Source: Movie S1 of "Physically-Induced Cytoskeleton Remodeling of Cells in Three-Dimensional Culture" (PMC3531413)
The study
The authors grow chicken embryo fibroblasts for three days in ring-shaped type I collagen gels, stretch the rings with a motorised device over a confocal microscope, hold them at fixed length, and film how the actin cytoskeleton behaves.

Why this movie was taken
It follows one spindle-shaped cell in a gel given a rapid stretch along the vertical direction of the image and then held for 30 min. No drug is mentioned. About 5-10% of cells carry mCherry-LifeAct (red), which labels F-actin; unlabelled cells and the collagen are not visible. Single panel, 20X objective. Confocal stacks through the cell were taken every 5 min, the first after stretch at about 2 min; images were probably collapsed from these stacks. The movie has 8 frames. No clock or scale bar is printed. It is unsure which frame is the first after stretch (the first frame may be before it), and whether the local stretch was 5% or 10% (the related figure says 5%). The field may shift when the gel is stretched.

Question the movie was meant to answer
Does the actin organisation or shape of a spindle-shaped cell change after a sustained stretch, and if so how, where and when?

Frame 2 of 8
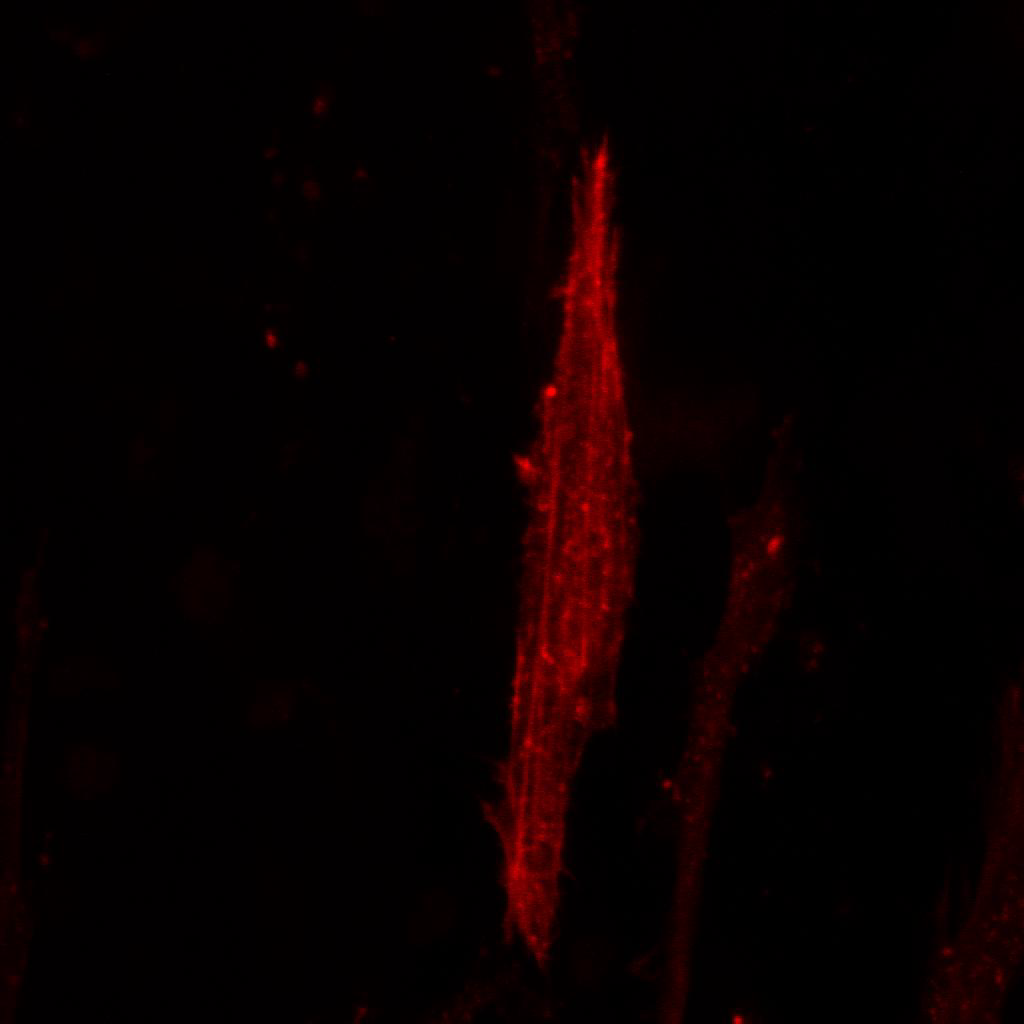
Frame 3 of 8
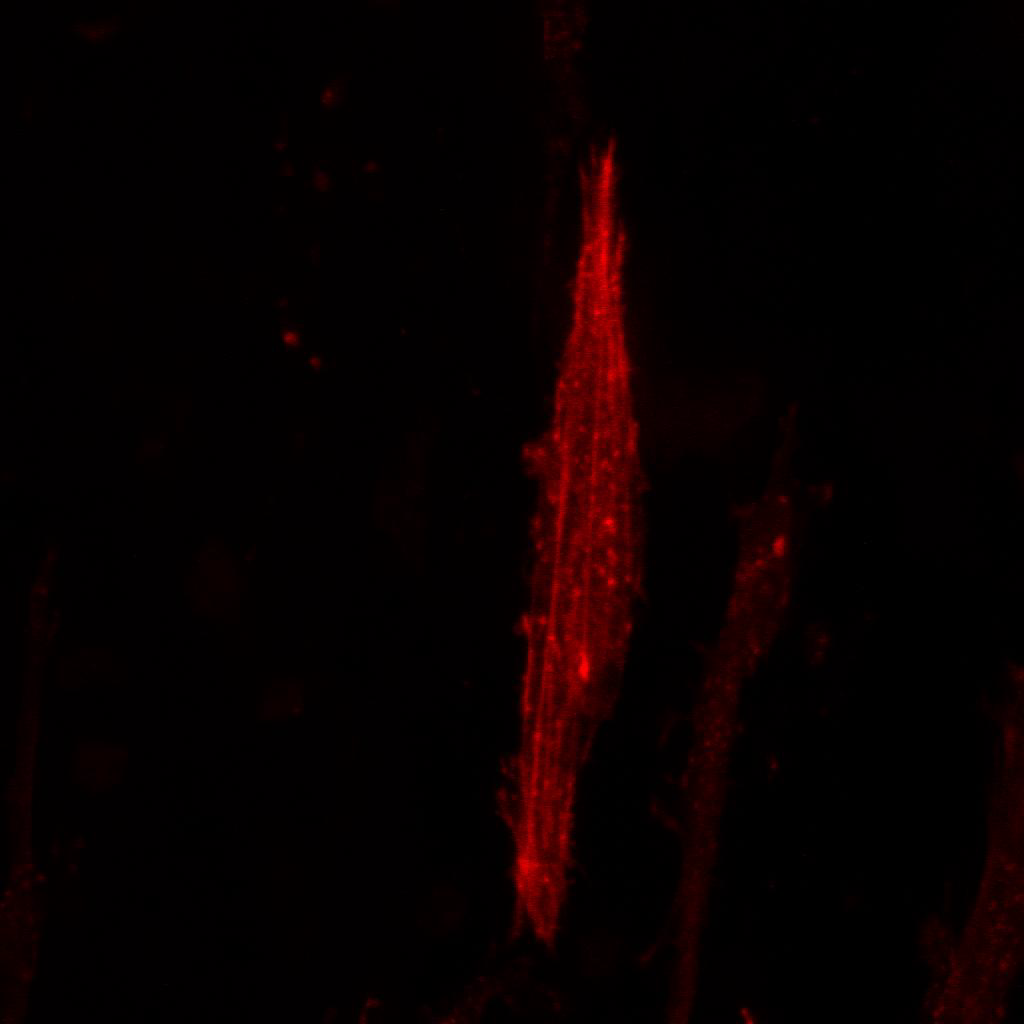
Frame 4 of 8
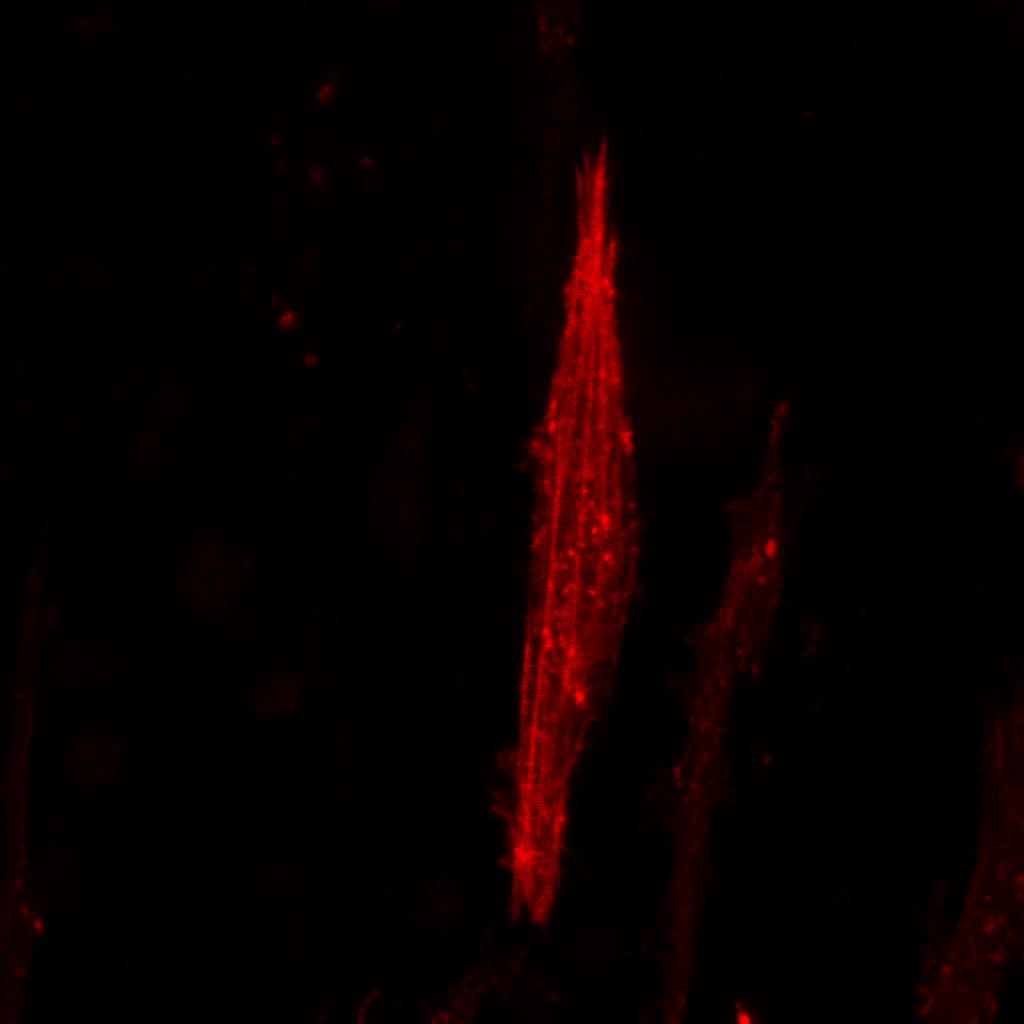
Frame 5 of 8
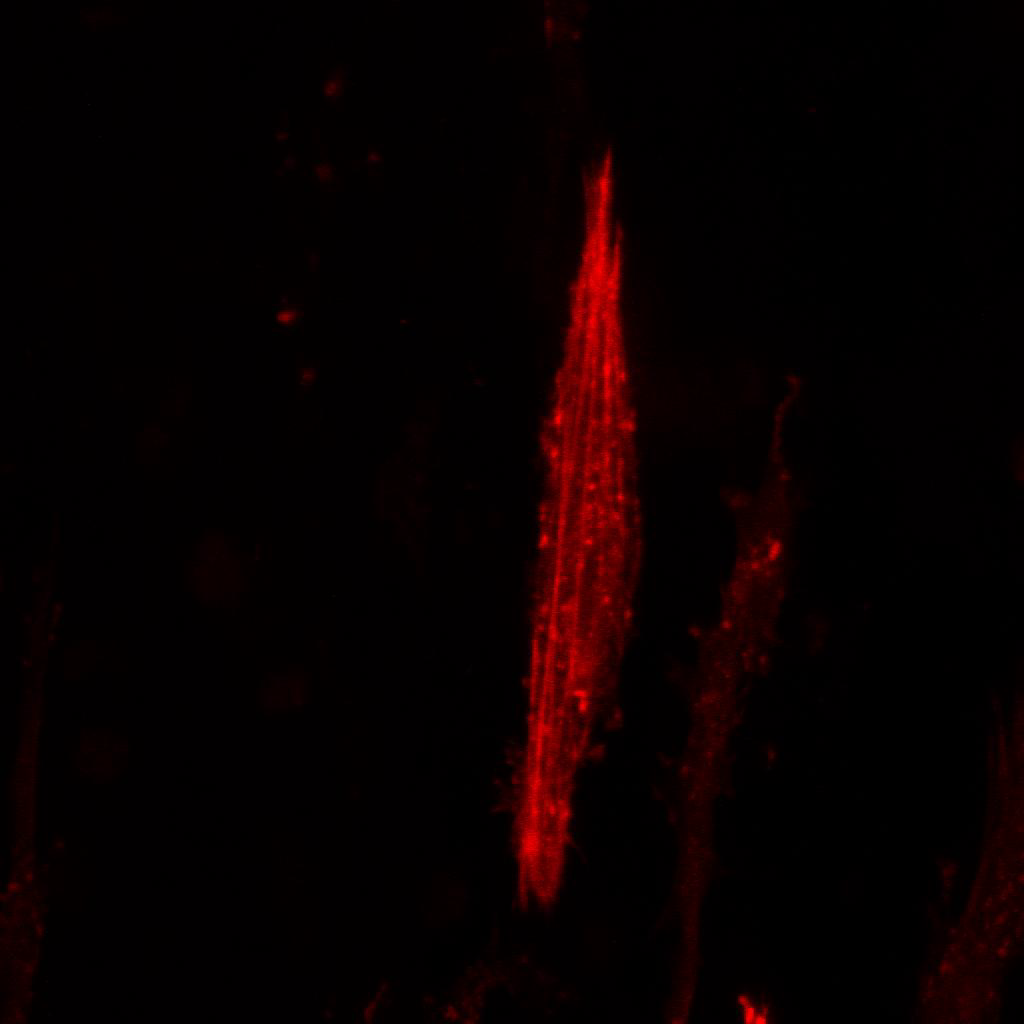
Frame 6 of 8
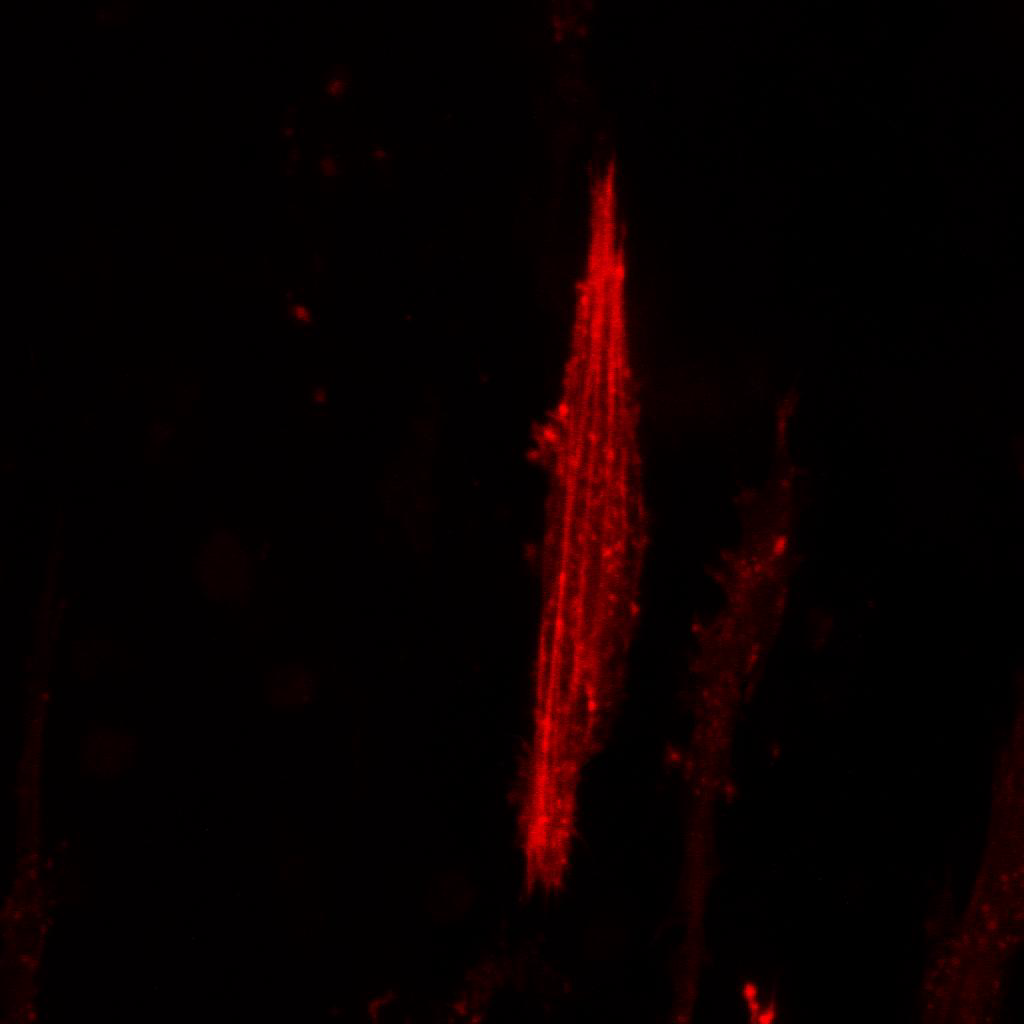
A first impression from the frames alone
Progressive two-ended retraction that passes the pre-stretch length while the surroundings keep their stretched spacing. The cell lengthens with its surroundings at the stretch, then shortens in every interval, ending about 16% shorter than in frame 2 and clearly shorter than in frame 1. Landmarks farther out do not converge. Elastic recoil to a resting length should stop near the original length, so this looks like an overshooting, active retraction. Inward motion is concentrated in the tapers and near zero in the mid-body. Stretch activation of myosin with slipping tip adhesions is one inference. Ordinary retraction already under way is another, since only one frame precedes the stretch and an unstretched cell in the same study also shortened.

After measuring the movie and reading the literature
One stretched fibroblast shortens past its starting length
In one spindle-shaped fibroblast, the actin-filled body drew in at both ends for 30 minutes after its gel was stretched by about 5% and held, finishing shorter than before the stretch while nearby objects stayed put; the paper already reports the shortening, and whether the stretch caused it is untested.

The tests that would settle the cause cannot be run here: there is no myosin block on this cell, no adhesion or collagen channel, no matched unstretched spindle cell, and only one frame before stretch. What follows concerns one cell.

The shortening is real. At the stretch, objects around the cell move apart by 4.9% along the stretch axis, close to the authors' bead measurement. They then keep their spacing to within 0.3%, so the gel remains stretched. Over the same time the cell loses 14-16% of its length, the two ends moving in by 61 and 67 px. Motion is largest in the tapers and small in the mid-body, although tracking along parallel fibres is weak. The tapers brighten, so fading is not the cause.

Does it pass its pre-stretch length? Fixed thresholds disagree: 8-12% shorter at the two lower ones, equal at 60, longer at 80, since the lower taper is dim in frame 1. Scaling the threshold to each taper's own brightness gives 15-18% shorter, or about 13-16% if the frame 1 end is moved in to exclude possible debris. I take the overshoot as probable, its size as uncertain.

The likeliest reading is active contraction with the ends giving way. Objects near the tips move 8 px or less, so the tips do not visibly drag their surroundings, though these objects may lie at other depths. A dim actin trail stays at the upper tip, so part of that withdrawal is the bright bundle leaving it. Passing the old length does not by itself exclude recoil of a pre-tensioned cell.

Several results count against the stretch as the trigger. The unstretched cell of Movie S2 shortens 4-8% vertically, or 0-6% along its own axis. Of three other stretched movies measured, only one shortens (S3); S4 lengthens and S6 does not change. The paper finds active contractile force independent of stretch.

The paper states that this cell 'contracted as reinforcement occurred, shortening in length along the stretch direction' and shows it in Fig 2A. I found no length trace, no comparison with the starting length and no test against the surroundings. Fibroblast protrusions retracting in collagen without stretch are known (PMC2764386). What is left is a measured detail of one cell, so I score it low.

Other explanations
1. Spontaneous retraction unrelated to the stretch (trigger question: about 45%; unresolved remainder about 20%). For: S2 shortens unstretched; control protrusions change over 30 min. Against: about half the size, and in branched protrusions rather than a bundled body. Not excluded.
2. Passive recoil alone (12%). For: a pre-tensioned cell that lets go could recoil below its in-gel length, so passing the old length does not prove active motion; the first reader's argument is too strong. Against: it continues about 25 min while fibres brighten.
3. Local matrix pulled in with the tips (8%). For: collagen is invisible and the near objects may lie at another depth. Against: near objects moved 8 px or less.
4. Actin leaving the tip while membrane stays (about 30% as a contributor, not exclusive). For: dim upper trail from frame 6. Against: none seen at the lower end. LifeAct cannot show membrane.
5. Tilt, focus or projection artefact (5% for frames 2-8; about 20% for the size of the frame 1 comparison). For: frame 1 has different brightness and a dim lower taper. Against: stable sharpness in frames 2-8.

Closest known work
PMC3531413 (source, opened) is nearest: same cell, shortening and contraction stated. Left as new: magnitude, two-ended symmetry, end length below pre-stretch length, and surroundings not following, in one cell. PMC2764386 (opened, passages): unstretched fibroblasts in 3D collagen extend and retract protrusions; no stretch step. PMC3933569 (opened, passages): step stretch aligns cells and fibres on collagen gels; no later two-ended shortening in the passages read. PMC2675060 (opened, passages): 2D stretch, traction drops and recovers without exceeding baseline; force, not length. PMC7203149 (opened, passages): microtissues lengthen under dynamic stretch; tissue scale, opposite sign.

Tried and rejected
Fading or threshold choice as cause of the frame 2-8 shortening: fixed and taper-scaled thresholds agree on direction, tapers brighten. Gel relaxing back: landmark scale constant. Plain zoom between frames 1 and 2: vertical +4.9%, horizontal A-D about +2%; this +2% also does not show the ~5% narrowing the paper reports, and depth or rotation may explain it. Shortening as common to the whole field: neighbour's upper tip is nearly static (413 to 401) while a bright body spot moves 34 px down; edge cells could not be tracked reliably. Landmarks topcell (clipped) and deb4 (changing shape) discarded. The first landmark script stopped on an edge error and was redone.

